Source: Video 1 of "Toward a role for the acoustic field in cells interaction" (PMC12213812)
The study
The authors attach a few human SH-SY5Y neuroblastoma cells to an AFM cantilever used as a vibration sensor, hold it 100 or 200 µm above a non-functionalized Petri dish, and film these cells (S-cells) together with others free on the dish below (P-cells). They ask whether the two groups interact at a distance, and by what means.

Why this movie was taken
It is an example of P-cell clusters in the neighbourhood of a sensor carrying S-cells. Transmitted-light microscopy, 40x objective, no fluorescent markers; colours are not labels. The dark triangular frame is the cantilever, in the foreground; S-cells are on it, P-cells in the background. Microcurrents in the medium can carry P-cells; drifting small particulate indicates the flow. Single panel, 37°C, 5% CO2. The paper states one image every 20 s; the movie's total duration is not given, and the first and last frames show no clock or scale bar.

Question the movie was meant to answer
How do P-cells and S-cells move over time, and do the paths or speeds of P-cells depend on their position relative to the sensor and the flow?

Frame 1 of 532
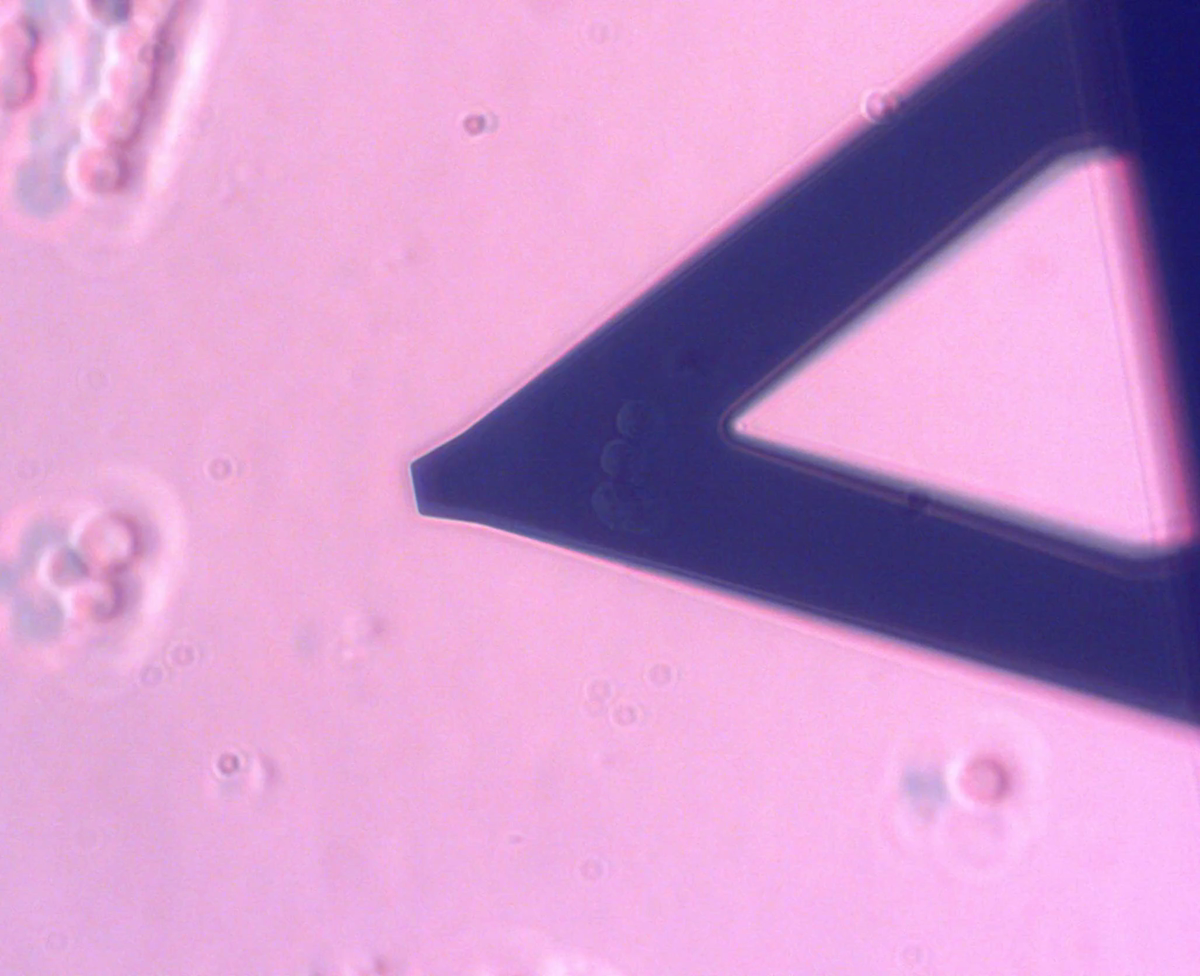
Two groups of SH-SY5Y neuroblastoma cells share one pool of medium without touching. A few S-cells ride on the cantilever as a short row of about four rounded bodies, faintly visible behind its tip. The P-cells lie on the dish 100 or 200 µm below: a compact cluster of about three beyond the tip, a larger chain-like group farther off, and an isolated cell or very small group beside the lower arm. Their blur fits that depth, and the pale duplicates beside them are probably optical, so cell counts are approximate.

In culture, SH-SY5Y cells normally grip adsorbed matrix proteins through integrins, spread, extend short neurites and hold neighbours through cadherins. Here the P-cells are round, with no visible neurites or lamellipodia, as expected for weak adhesion to an untreated dish. Loosely held clusters could be carried by microcurrents, whereas active crawling would require traction on the dish. Any influence from the S-cells would have to cross the medium, perhaps as secreted molecules or mechanical vibration, but neither is visible here.

This is the starting arrangement, so one frame cannot show movement or attraction. The test is whether P-cells later move differently from the small drifting particles, and whether that difference depends on their position relative to the sensor.

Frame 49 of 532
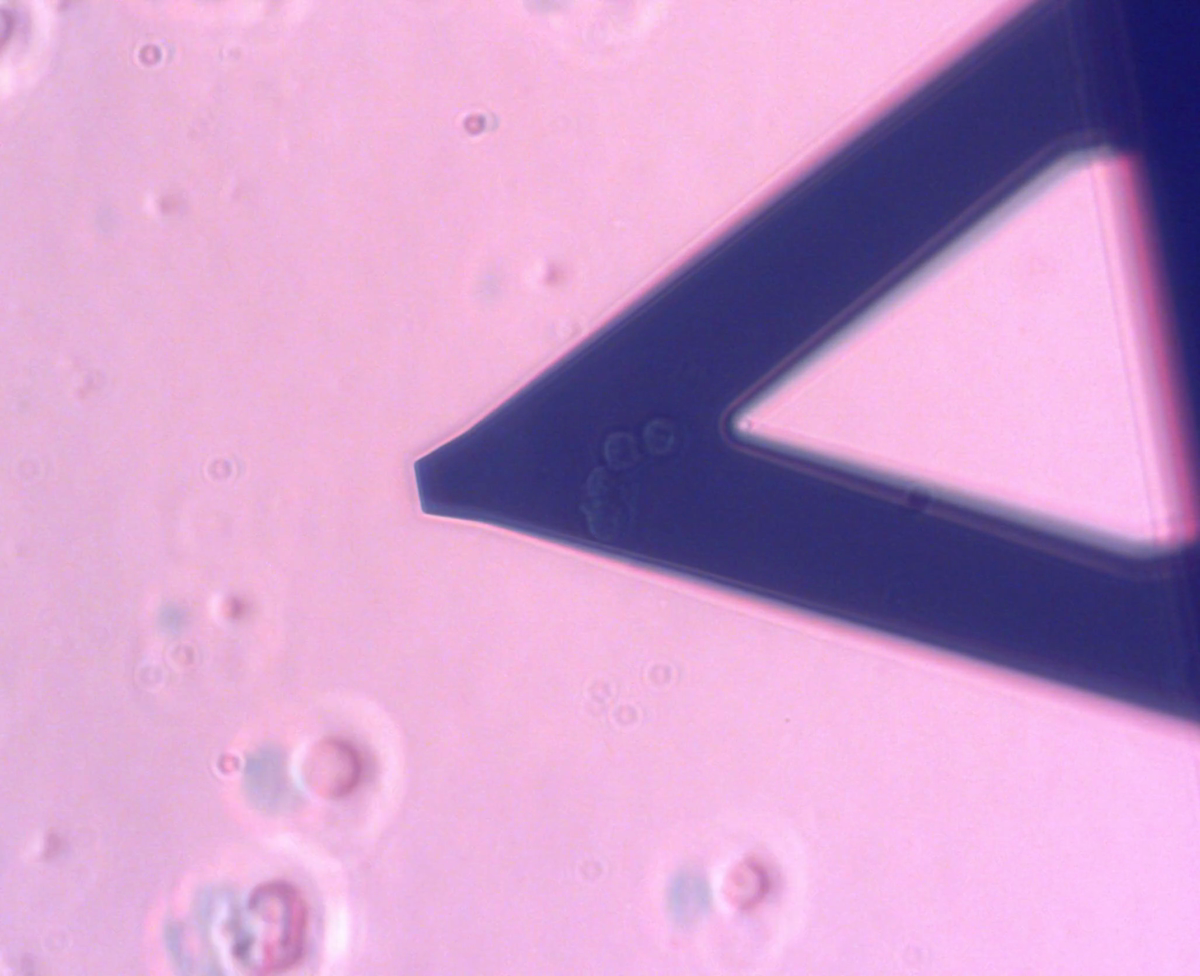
The P-cells behave as loose passengers in the medium, while the S-cells stay attached but rearrange. The three-cell P-cluster beyond the tip is gone by frame 4, and the chain-like group folds and leaves more gradually. New groups emerge from behind both arms and travel away from the cantilever base. The first, a large rounded cell, comes from the lower arm by frame 10 and crosses the isolated cell in projection at frames 11-12 without taking it along. The isolated cell itself moves early, rests until about frame 34, then drifts the same way; it is one cell throughout. Shared direction and rounded bodies favour microcurrent over crawling; unequal pauses could reflect brief sticking to the dish or slower local flow. A small body slips past the tip, slows and comes to rest while others keep drifting. Nothing visibly gathers at the sensor.

The end S-cell swings gradually around its neighbour, and late on the lower pair realigns along the row. Since the cantilever barely moves, this is real rearrangement. Cortical actomyosin tension pulling on cell-cell contacts probably contributes, though flow could also turn loosely held cells.

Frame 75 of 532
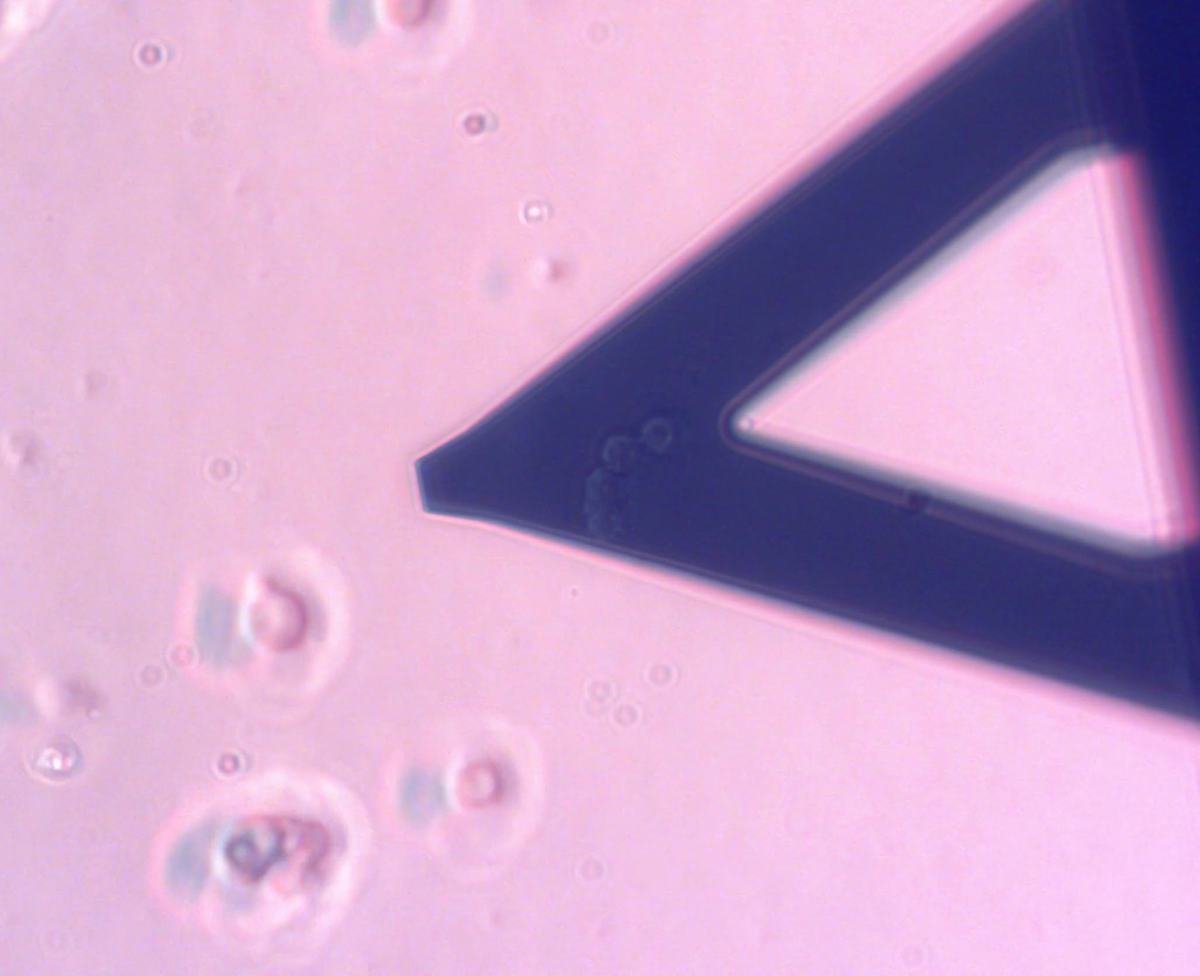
The P-cells stop sharing one course, and three groups on the lower-arm side come closer to the sensor tip in projection. This qualifies my earlier "shared direction" and "nothing gathers". The large rounded P-cell travels quickly until it reaches a nearly stationary small body, then halts with that body apparently against its rim. The lower-arm cell keeps going, then slows almost to a stop, while the multicellular cluster advances slowly and turns.

The large cell's halt while its neighbour still moves suggests a local anchor, probably adhesion to the dish or the small body. Early on, a small body farther from the sensor takes a similar course, so microcurrent can explain much of the approach. Late on, another P-cell edges into view from the opposite side, so flow may not be uniform; attraction remains unproven. None of the P-cells shows a crawling front.

The S-cells keep their attachment, with the lower pair settling into a straighter column, probably through continued adjustment of cell contacts.

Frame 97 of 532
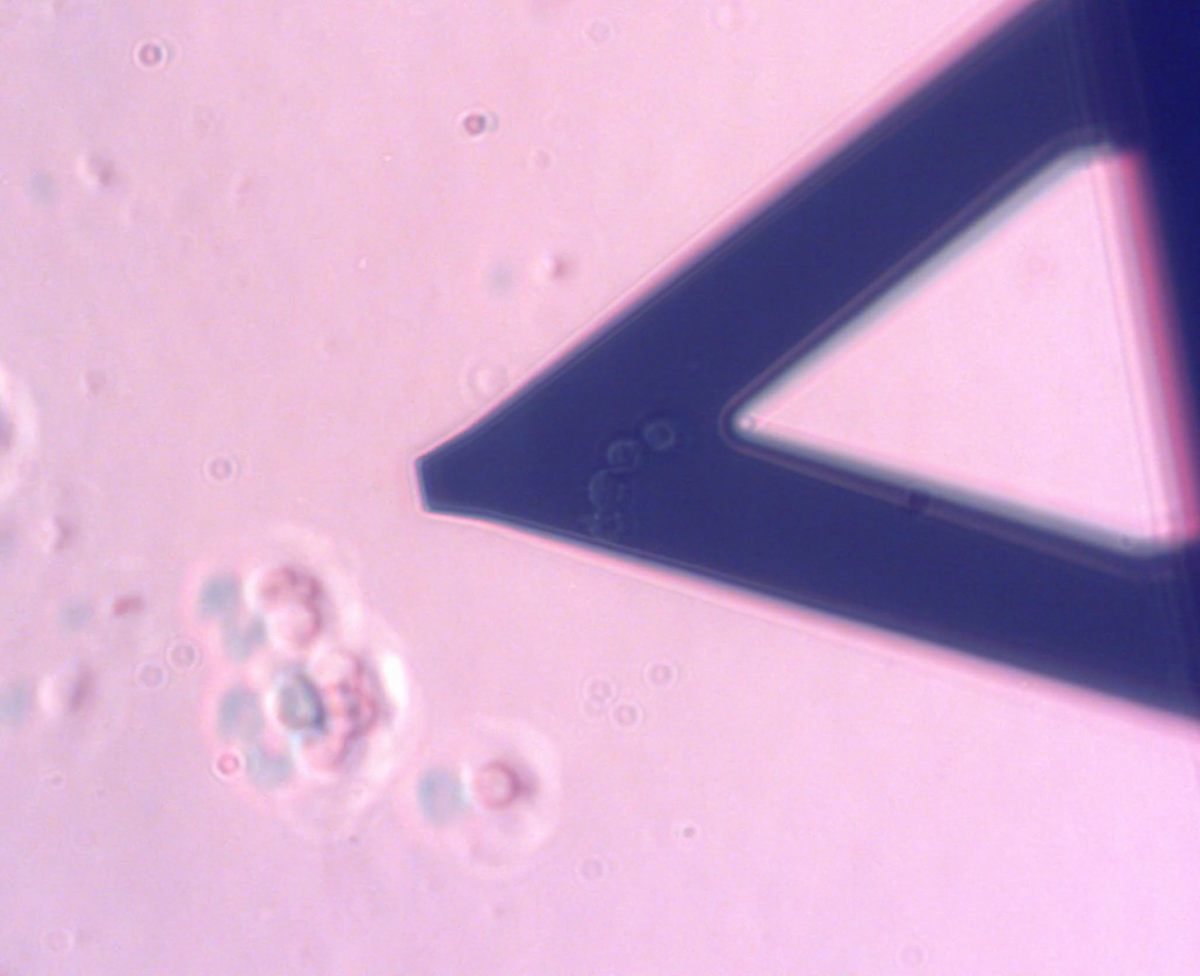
The free P-cells now gather with one another. The multicellular cluster creeps at first, speeds up toward the halted large P-cell, then stops beside it by about frame 90. The cluster turns during the fastest stretch, so it moves as a loose but cohesive body, probably carried by microcurrent rather than crawling. The speed-up leaves room for local flow changes, release from the dish or attraction between P-cells. The nearby lower-arm cell barely moves, perhaps because it has stuck.

The small body that the large P-cell met earlier stays on its rim, making a second lobe. As the cluster arrives the pair turns, and by frame 97 the two lobes stand out clearly. The second lobe is therefore a captured neighbour, a small cell or fragment, and not the product of division. Staying joined while turning suggests adhesion within the pair, possibly through cadherins; its contact with the new cluster is seen only in projection.

The group stops short of the sensor, while the S-cell row changes only slightly.

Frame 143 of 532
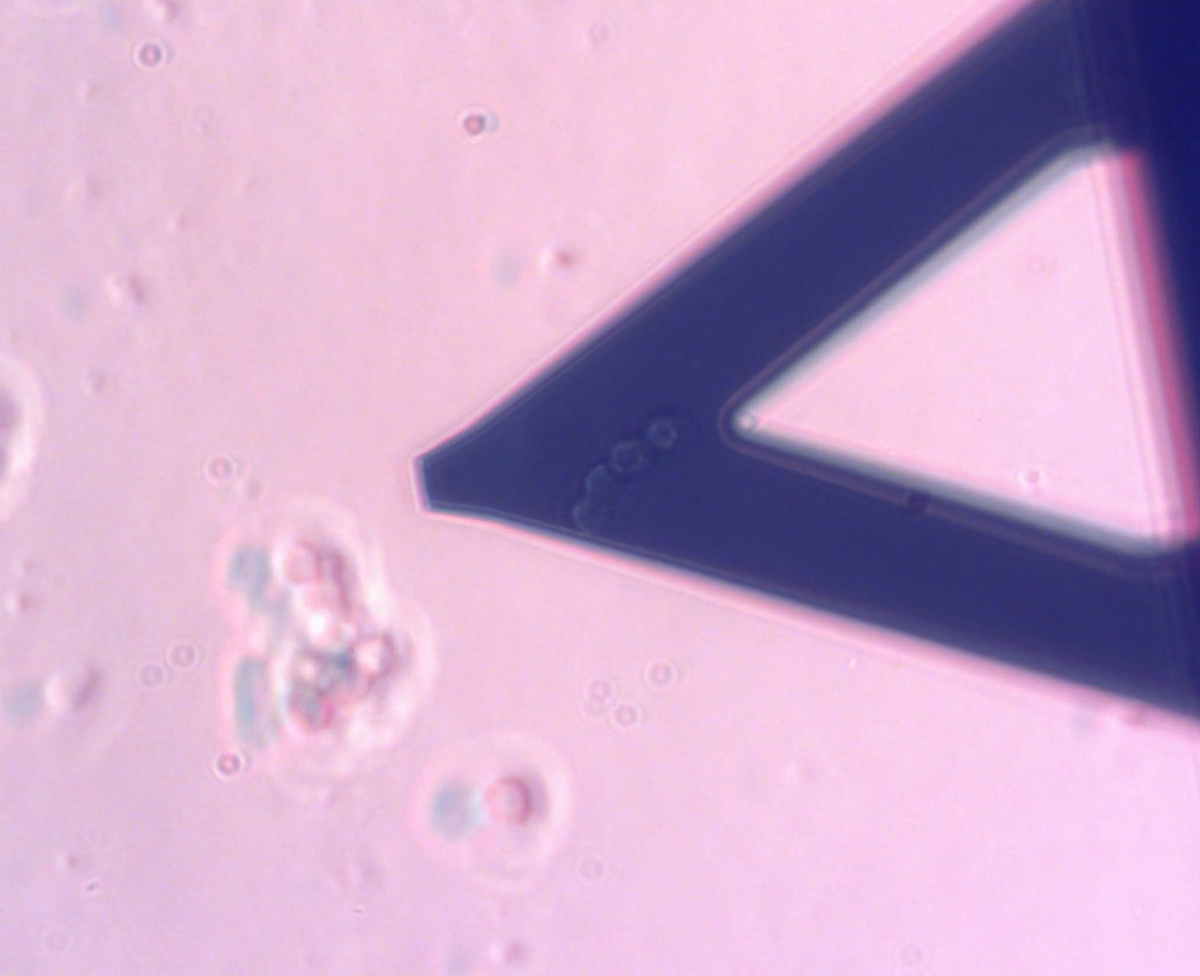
The two P-cell groups now hold together as one aggregate and rearrange internally instead of drifting on. The large P-cell and the small body on its rim remain two stacked bodies. The lower one meets the multicellular cluster early, making a continuous chain. The cluster then reshapes most after about frame 128, when its cells shift around one another and one rounded body comes to lie on the sensor-facing side. Probably cadherin contacts and cortical tension draw the cells together, though flow or rolling of a loosely anchored aggregate could also turn them.

Small bodies still come and go nearby while the aggregate and the lower-arm cell shift only slightly, so both are probably held to the dish, unless the particles travel in a faster layer above. The aggregate makes no sustained advance on the sensor, which weakens the case for attraction.

The S-cells again move on a fixed cantilever: the end cell swings outward, toward the tip, turning the bent row into a straighter oblique line.

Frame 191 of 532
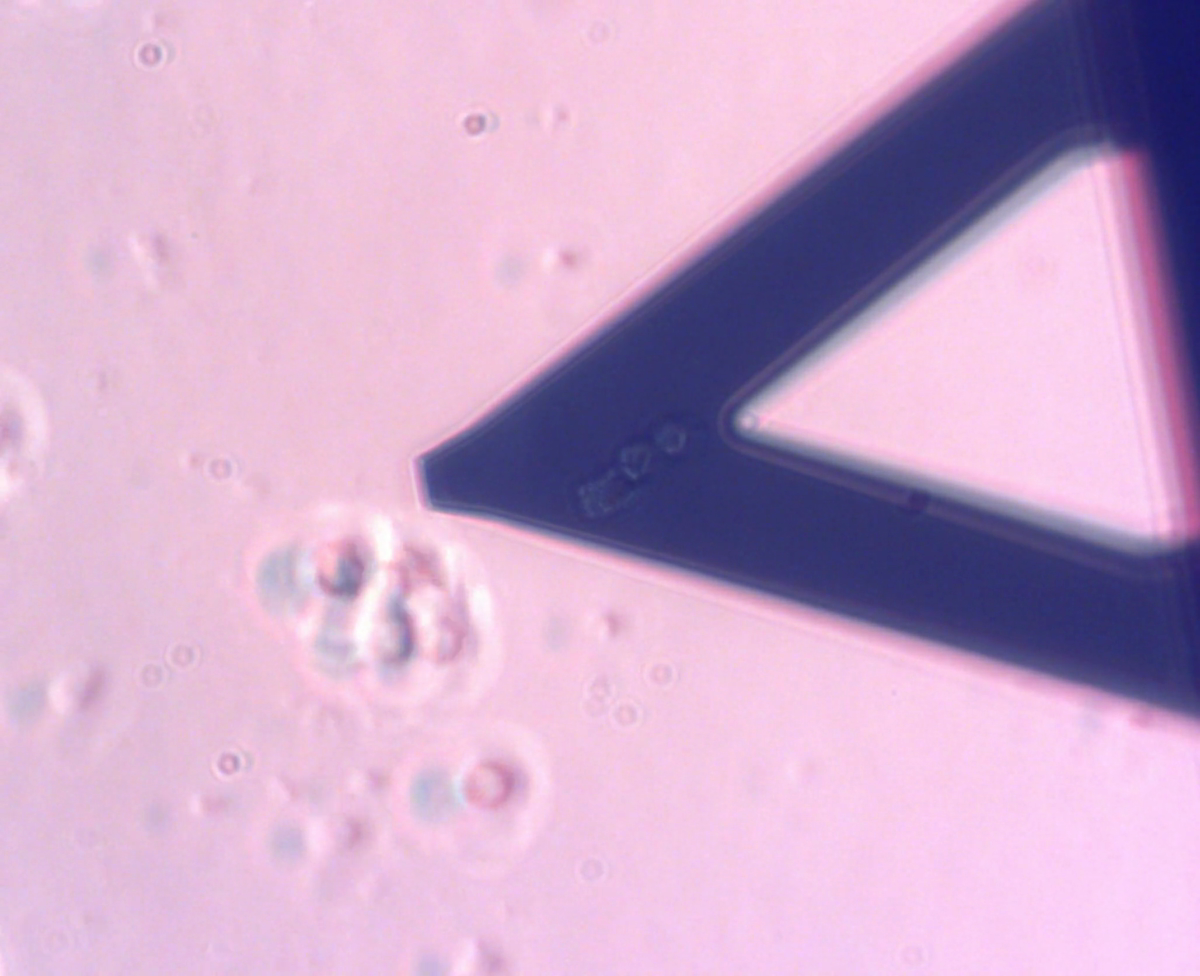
The P-cell aggregate shortens from a loose chain into a compact, rounded clump while edging closer to the sensor tip. It first shifts as a whole toward the tip, until about frame 159; then its middle broadens, and between frames 175 and 191 its two ends draw inward as cells move beside one another. In other cell aggregates, cadherin adhesion and cortical actomyosin tension drive such rounding by enlarging cell-cell contacts. That is probable here, though the clump tipping or rolling could also shorten its projection.

This advance qualifies my "no sustained advance". Still, some gain comes from rearrangement. The lower-arm cell shifts slightly the other way, and a small body that arrives early beside it then stays nearly put, so neither uniform flow nor a general pull toward the sensor explains everything.

The S-cells also tighten: the end cell swings up beside its neighbour, making a compact pair at the tip-facing end of the row. Similar compaction in both groups does not establish communication.

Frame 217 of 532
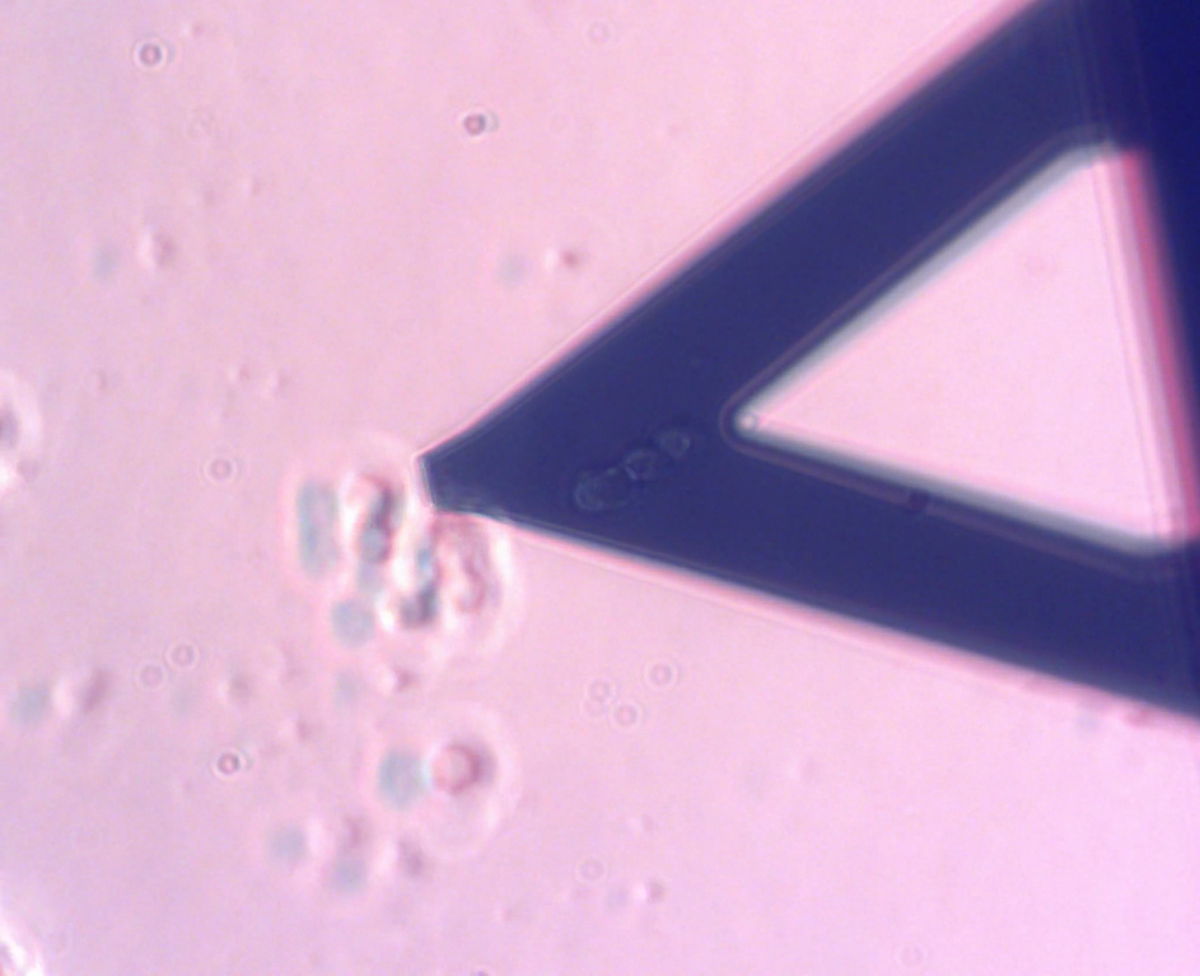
The P-cell aggregate resumes its advance and comes to lie at and partly beneath the sensor tip in projection. Almost still at first, it moves fastest between about frames 195 and 204, then mostly turns and rearranges: the cells just beyond the tip form a two-cell column beside the main mass. This partial reopening makes tipping or rolling a stronger part of the earlier "compaction", while contacts, probably cadherin-based, still keep the cells together. Overlap is not contact, because the sensor was held 100 or 200 µm above the dish.

The lower-arm cell first creeps away from the tip, then reverses after about frame 204, so it is not permanently anchored. A small body crosses from the arm to beneath the aggregate on a different course, but another rises toward the tip side. Uneven microcurrents could therefore still drive the approach; attraction also fits, but is untested.

The S-cell end pair becomes one rounder outline, probably through tighter contact or overlap.

